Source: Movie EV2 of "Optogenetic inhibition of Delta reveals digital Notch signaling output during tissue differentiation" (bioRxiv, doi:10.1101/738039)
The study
The authors made a light-sensitive version of the Notch ligand Delta (Delta::CRY2) and use blue light to perturb Notch signalling in living Drosophila embryos while filming transcription of sim, a Notch target gene used as a marker of the mesectoderm.

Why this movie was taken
It is the control, an embryo without Delta::CRY2 given the same blue-light protocol for 60 min from the onset of nuclear cycle 14. The embryo carries MCP-GFP and a sim-MS2 reporter; MCP-GFP binds nascent sim-MS2 RNA, so a bright spot (white on black) marks a nucleus transcribing the reporter. Single panel, ventro-lateral side facing the coverslip, 488 nm spinning-disk confocal. Each frame is a maximum projection of 63 planes 0.4 µm apart, every 30 s; the printed clock runs from 00:00 to 19:00 (min:s). Filming began once spots were visible and was continued until the onset of ventral furrow formation. Scale bar 10 µm. The frames carry no genotype label; identification rests on the file's caption and matching timing.

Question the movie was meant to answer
How do the number, position and brightness of sim transcription spots behave over time in a control embryo?

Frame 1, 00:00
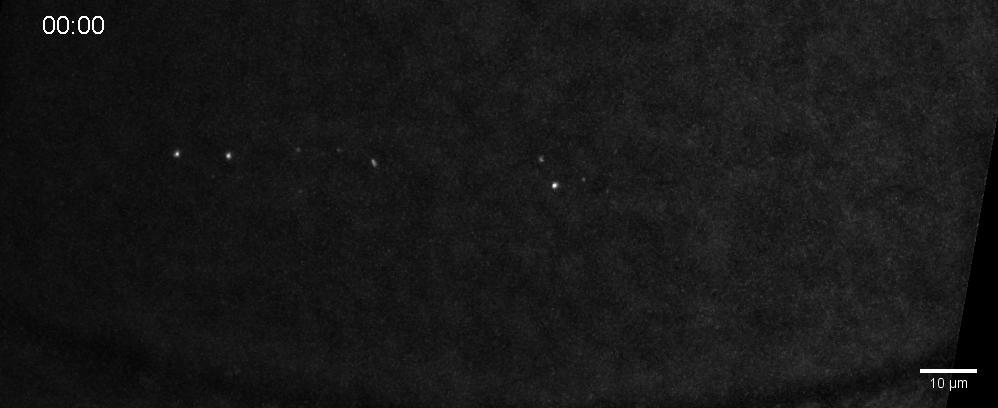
The embryo is in nuclear cycle 14, when membranes grow in to turn the syncytial layer of nuclei into cells. From other work, Dorsal, Twist and Snail pattern the ventral side. Snail represses sim in the mesoderm, while Delta from mesodermal cells activates Notch in the single cell row bordering each side. There, cleaved Notch enters the nucleus and works with Su(H), alongside Dorsal and Twist, to switch on sim and specify mesectoderm. MCP-GFP gathers on nascent sim-MS2 RNA, so spot brightness reports roughly how many polymerases are engaged on the reporter at that moment, not accumulated mRNA or Notch activity directly. Without Delta::CRY2, blue light should leave Delta signalling intact, so this embryo gives the normal time course and tests whether illumination alone disturbs it.

Transcription has just become detectable and is patchy. Three nuclei carry strong spots and a handful carry weak ones, nearly all along one narrow line, probably one of the two mesectoderm rows. Gaps several nuclei wide separate them, and the close-up region, roughly along the line's continuation, has no clear spot. Position thus already looks restricted, while onset differs between nuclei. Silent nuclei may not have started, may be between bursts, or may be below detection; one frame cannot distinguish these.

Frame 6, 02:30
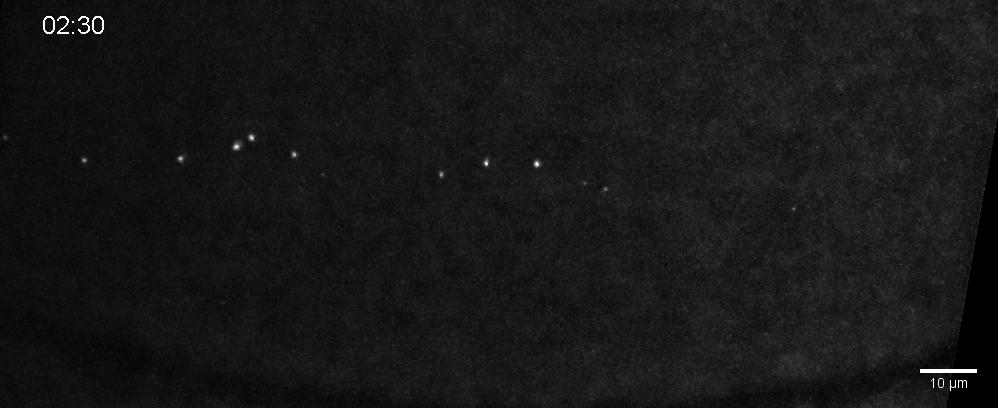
The mesectoderm row is filling in, as more nuclei start transcribing sim while a few of the early ones stop. About eight nuclei now carry clear spots and around five carry weak ones, all still close to the same line. Recruitment is staggered: nuclei next to the early active group brighten over the first 1 to 1.5 min. Others appear in the central gap only around 02:00 and strengthen within 30 s, and one faint spot, seen in a single frame so far, lies farther along the row. Probably each nucleus crosses its activation threshold separately as Notch signalling builds up.

Two initially active nuclei lose their signal. One of the brightest, slightly off the line, fades over about 2 min while its dim neighbour becomes strong. Such a decline fits polymerases finishing after initiation stops, either between bursts or through repression. Snail could be the repressor if that nucleus is on the mesoderm side, but the frames cannot show this. Early activity therefore does not guarantee sustained activity.

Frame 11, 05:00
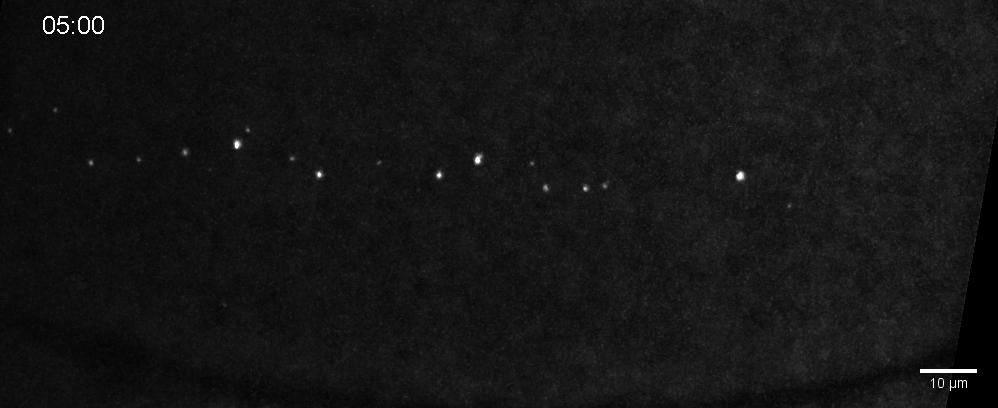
The mesectoderm row is still recruiting nuclei, and individual nuclei are adjusting sim output independently. About 18 spots are now detectable, up from about 13, but many are weak and only about five are strong. Both nuclei that had gone quiet by 02:30 are transcribing again in the same places: one is faint from 03:00 and clear by 05:00, the other reappears at 05:00 after about 2.5 min without signal. Their return fits a pause in polymerase initiation better than stable repression.

The farther nucleus first seen faintly at 02:30 was a real start: it strengthens by 03:30, then fades almost to background by 05:00. Its neighbour is faint at 03:30 and becomes the brightest site in view by 04:30 to 05:00. A rise this fast suggests rapid polymerase loading, probably a switch into a high-initiation state.

Three nuclei in the earlier active stretch dim while an adjacent nucleus strengthens or returns, which argues against bleaching as the main cause. Those three lie on the same side of their active partners, so refinement toward a single-cell row is possible, but pausing explains it as well. Several-nucleus gaps remain silent.

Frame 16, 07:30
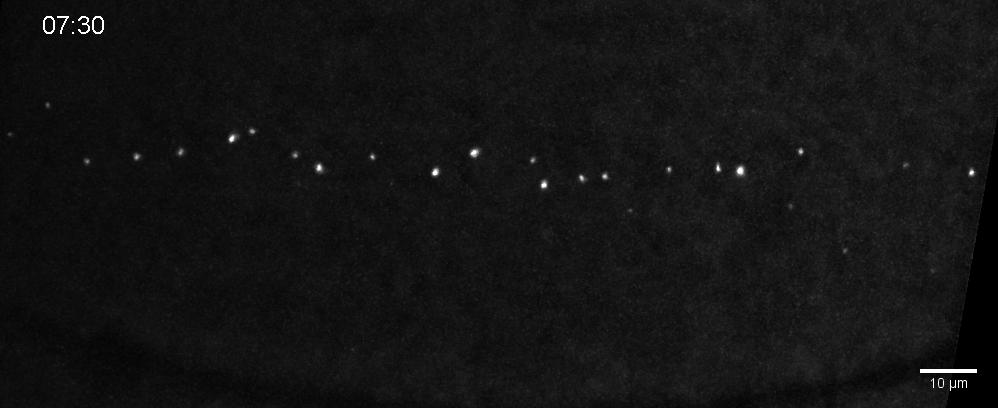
The mesectoderm row is becoming nearly continuous, because silent nuclei switch sim on while active ones keep transcribing. Detectable spots rise from about 18 to about 26, and essentially all the earlier row nuclei remain active. The wide gap beside the brightest nucleus fills one nucleus at a time, at 05:30 and then 06:00, each spot strengthening over the next 1 to 1.5 min. Nuclei farther along follow, one near the edge of view from 05:30. Staggered but sustained onset probably reflects Notch input now holding above threshold along the boundary; in other embryos the sim enhancer also switches on across the row within about 10 min and then stays active (PMC6706658).

The three dim nuclei beside active partners have persisted and brightened, so refinement by repression is now less likely. The farther nucleus that faded by 05:00 was undetectable for about 1 min and returns faintly by 06:30, which fits intermittent bursting.

A few weak spots lie off the row, two of them about three nuclei away (16 to 20 µm) on one side. They could be weak ectopic activation or local row irregularity; without tissue landmarks, their fate is unclear. In other embryos a sim reporter is also transcribed in some mesodermal cells (PMC6706658).

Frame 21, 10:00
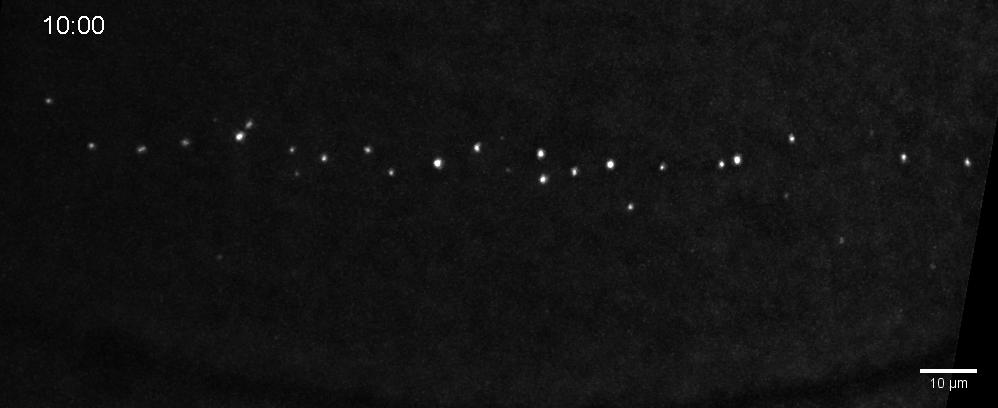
The mesectoderm row has moved from mainly recruiting nuclei to sustaining sim transcription. Nearly every row nucleus active at 07:30 is still active at 10:00, so the system is approaching a stable row. Detectable sites rise only from about 26 to 30, and most additions are faint. The clearest recruit fills a central gap, faint at 08:00 and firm by 09:30. A gap of several nuclei toward one end stays essentially silent.

Output is still tuned nucleus by nucleus: several row nuclei strengthen while a formerly very bright one dims by 08:00 and stays on. This fits fluctuating polymerase loading under maintained Notch input, and argues against light generally shutting transcription down. One bright site briefly looks double at 09:00, perhaps from resolved sister chromatids or movement during the stack.

A nucleus about one cell off the row strengthens gradually into a clear site, so off-row activity is not always weak or transient. More distant sites remain faint, including one new since 08:30, suggesting confinement is strong but imperfect.

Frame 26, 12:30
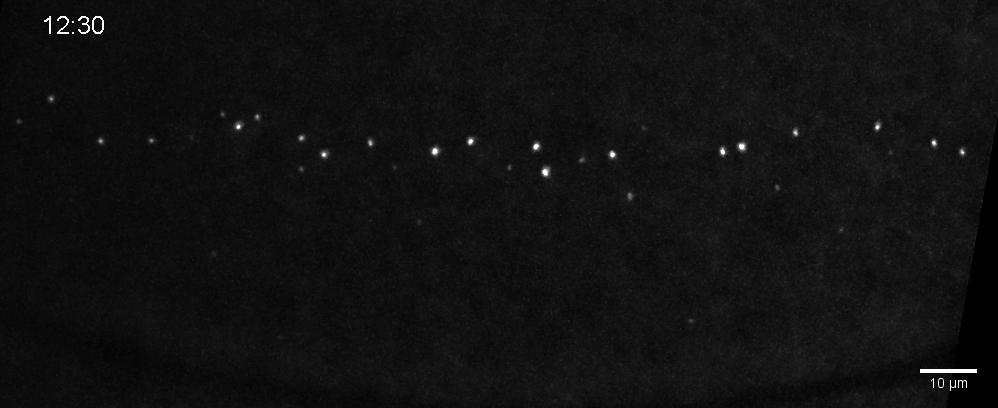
The mesectoderm row now holds roughly constant activity through turnover: a few nuclei switch sim on as others quieten, leaving just over 30 detectable sites. Toward one end, in and beside the previously silent gap, one nucleus is barely detectable at 10:30 and strong by 12:00, and a second rises from 11:00. Their neighbour between them fades almost to background. Recruitment therefore was not finished at 10:00.

In the central row, one nucleus declines from 10:30 and is undetectable by 12:00, reopening a gap of about 20 µm. Two others slightly to one side of the row become very faint. Nearby nuclei stay strong, and one partner of a bright pair strengthens by 11:30, so bleaching or a general light effect fits poorly. Pauses in polymerase initiation or local loss of activating input are both possible.

The clear off-row site dims by 11:00 but persists. Another weak site, over 25 µm from the row, has persisted since 10:30. Sharpening by off-row dimming is possible, but some nuclei on that side remain strong.

The tissue is not quite still: since 07:30 the row and the off-row nuclei have crept together about 2 to 4 µm, away from the side where the off-row sites lie. The cause, slow tissue flow or slight rolling of the embryo, cannot be told here.

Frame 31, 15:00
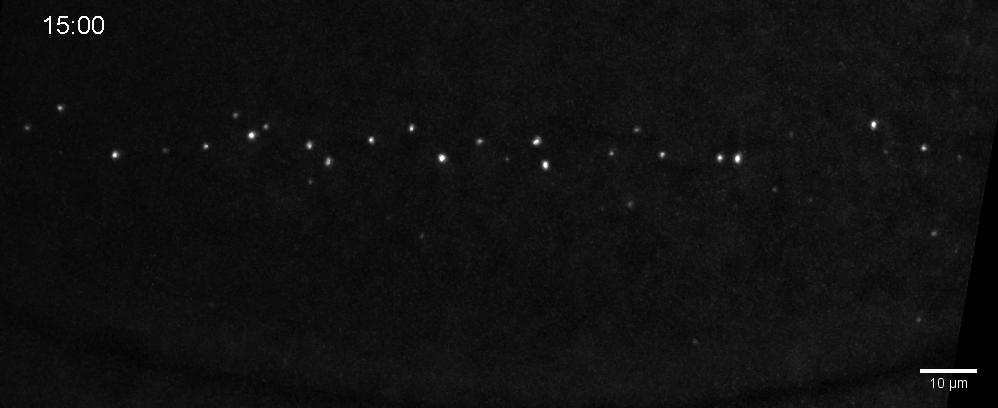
The mesectoderm row keeps its output as individual nuclei exchange high and low sim transcription; about 30 sites are clear, or about 35 with faint ones. The nucleus that had left the 20 µm gap open resumes in the same place, faint by 13:00 and clear by 15:00 after roughly 1 min without signal, so its silence was a pause rather than a permanent shut-off. A second nucleus just beside the gap becomes clear by 13:30, and another new row site appears at 13:30 and is strong by 14:30. Meanwhile one bright nucleus bordering the gap dims by 13:30, and another farther along falls almost to background by 14:30. Diffuse MCP-GFP has faded by about a third since 00:00, probably by bleaching, which dims all spots gently; these sharp local falls beside strong neighbours instead point to changes in initiation.

Off-row activity also turns over: one weak site disappears, while two others emerge from about 13:30 at roughly 15 and 30 µm from the row. The nearer becomes clear, weakening the suggestion of progressive sharpening.

The slow sideways creep reverses at about 13:00. One end of the row and the most distant persistent site then shift about 2 to 4 µm toward the off-row side, while the centre hardly follows. This could be early tissue movement before furrowing. The dark margin of the imaged tissue stays put, so whole-sample drift is unlikely, but the embryo may roll; no furrow is visible.

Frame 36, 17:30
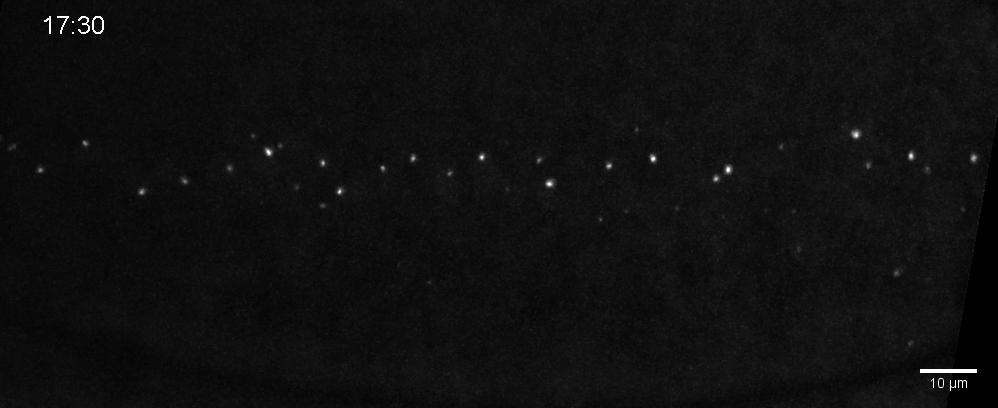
The mesectoderm row keeps transcribing sim while the tissue carrying it starts to move faster. One end of the row shifts about 6 to 8 µm sideways, the centre mostly 2 to 5 µm and the other end only about 2 µm, and both ends draw inward by a few micrometres. Two remote off-row nuclei on the side toward which the row moves travel about 8 µm, whereas one on the opposite side hardly moves. The gradient is uneven, however: a nearer off-row nucleus on the leading side moves only about 1 µm, like the part of the row beside it. Ventral cells beginning to pull on their neighbours before furrowing would fit, and would place the mesoderm on the leading side. Embryo rolling could contribute, and no furrow is visible.

Sim output still turns over. One of the brightest central nuclei falls to weak by 16:30 and stays weak, and another dims by 17:00, while a neighbour strengthens. A faint nucleus toward one end becomes clear by 17:00. About 30 sites are clear, and counting faint ones the total approaches 40, partly because active nuclei enter at the edges and partly because weak off-row sites have been added, new ones from 15:30 to 16:00. If that side is mesoderm, Snail repression there is probably incomplete.

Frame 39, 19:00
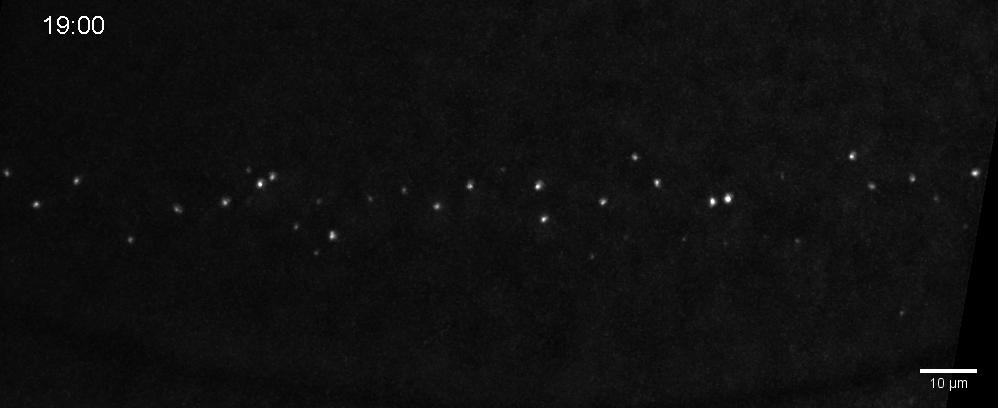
The mesectoderm row is still transcribing sim as it is carried sideways faster than before, at roughly 3 to 4 µm per min. Most row nuclei move about 4 to 8 µm in 1.5 min, and one end moves only about 3 µm. The movement now involves the sheet as a whole: the nucleus on the trailing side that hardly moved before 17:30 now travels about 5 µm, nearly as far as the row and the off-row nuclei ahead of it. One central pair separates from about 4.5 to 6 µm, but its spacing was already 5 to 5.6 µm early on and another pair shows no such lag, so stretch is not established. In other embryos, furrow invagination drives rapid ectodermal movement (PMC9081377), which could explain the acceleration; embryo rolling may add to it, and no furrow is visible. The inward draw of both ends does not continue; one half now drifts slightly outward.

About 30 sites remain clear, or about 36 with faint ones. Three dim nuclei strengthen, while several others fade, including two close together that become faint. Three remote off-row sites disappear, and another dims but persists. Repression or burst pauses could explain this, so late sharpening remains unproven.

Overall, this control embryo shows staggered onset, then sustained, largely row-restricted sim output with constant nucleus-level turnover, and no general shutdown under illumination.

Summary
In mesectoderm, Delta from the mesoderm activates Notch in a single bordering cell row. Cleaved Notch, with Su(H), Dorsal and Twist, switches sim on, while Snail represses it in the mesoderm (all from other work). MCP-GFP spots report nascent sim-MS2 transcription, not Notch itself.

At 00:00 a few nuclei were active, nearly all along one line. Neighbours joined one by one: about 13 sites at 02:30, 18 at 05:00, 26 at 07:30 and 30 at 10:00, in line with the roughly 10 min activation window reported for this enhancer (PMC6706658). Individual nuclei often rose to strong output within 1 to 1.5 min, probably through rapid polymerase loading once activating input crossed a threshold. From 10:00 about 30 sites stayed clear, or 32 to 39 with faint ones, although nuclei kept brightening, fading and returning. At least three nuclei went quiet and resumed in the same place, as expected of pauses in initiation. Weak off-row sites grew from about two at 07:30 to about six after 15:00.

The tissue first crept about 3 µm one way (07:30 to 13:00), then reversed and moved the other way, accelerating to 3 to 4 µm per min by 19:00. Mesoderm contraction and furrowing are a likely cause of the second movement, but no furrow became visible.

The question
In this embryo, sim spots rise from under ten to about 30 within 10 min, then hold near that number until 19:00, with extra faint sites late on (compare 00:00, 05:00, 10:00 and 19:00). They stay largely in one narrow, irregular row with some gaps and sparse off-row sites. Summed spot brightness rises about sevenfold to a plateau at 09:00 to 10:30, then falls by about a quarter by 19:00. Diffuse MCP-GFP fades by about 15% over that second period, so much of the fall may be bleaching. Individual nuclei vary: the bright pair seen at 10:00 is strong at 19:00, while others dim, pause or start late.

The movie answers clearly for number and position. Brightness is less certain, because the brightest spots saturate and the reporter bleaches. The illumination did not abolish sim. Whether it changed sim subtly cannot be judged without an unilluminated embryo, and the genotype rests on the caption.

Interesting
1. Remote weak sites lie almost all on the side toward which the row finally moves (10:00, 15:00). If that is mesoderm, Snail repression may be incomplete there; a sim reporter was also seen in some mesodermal cells elsewhere (PMC6706658). The asymmetry is clear; the cause is a guess. Co-imaging Snail, and reducing its dose, would test it.

2. Neighbouring nuclei differ in persistence: some stay on for most of the movie, while others pause for 1 to 2.5 min or start after 10:00. In other embryos, two sim alleles in one nucleus start nearly together but fluctuate separately (PMC6706658), so here start times may reflect Notch input and pauses local promoter activity. The differences are clear; the cause is not. Two alleles with tracked nuclei would show whether these pauses are shared.

3. Transcription continues while the row moves, by roughly 5 to 15 µm between 15:00 and 19:00. At first the displacement is uneven, one end and the remote nuclei leading; in the last 1.5 min even trailing nuclei move about 5 µm. Mesoderm may be pulling the mesectoderm before a furrow is in view. I am moderately confident, since embryo rolling could contribute. Membrane and myosin imaging, or blocking mesoderm contractility, would separate these.

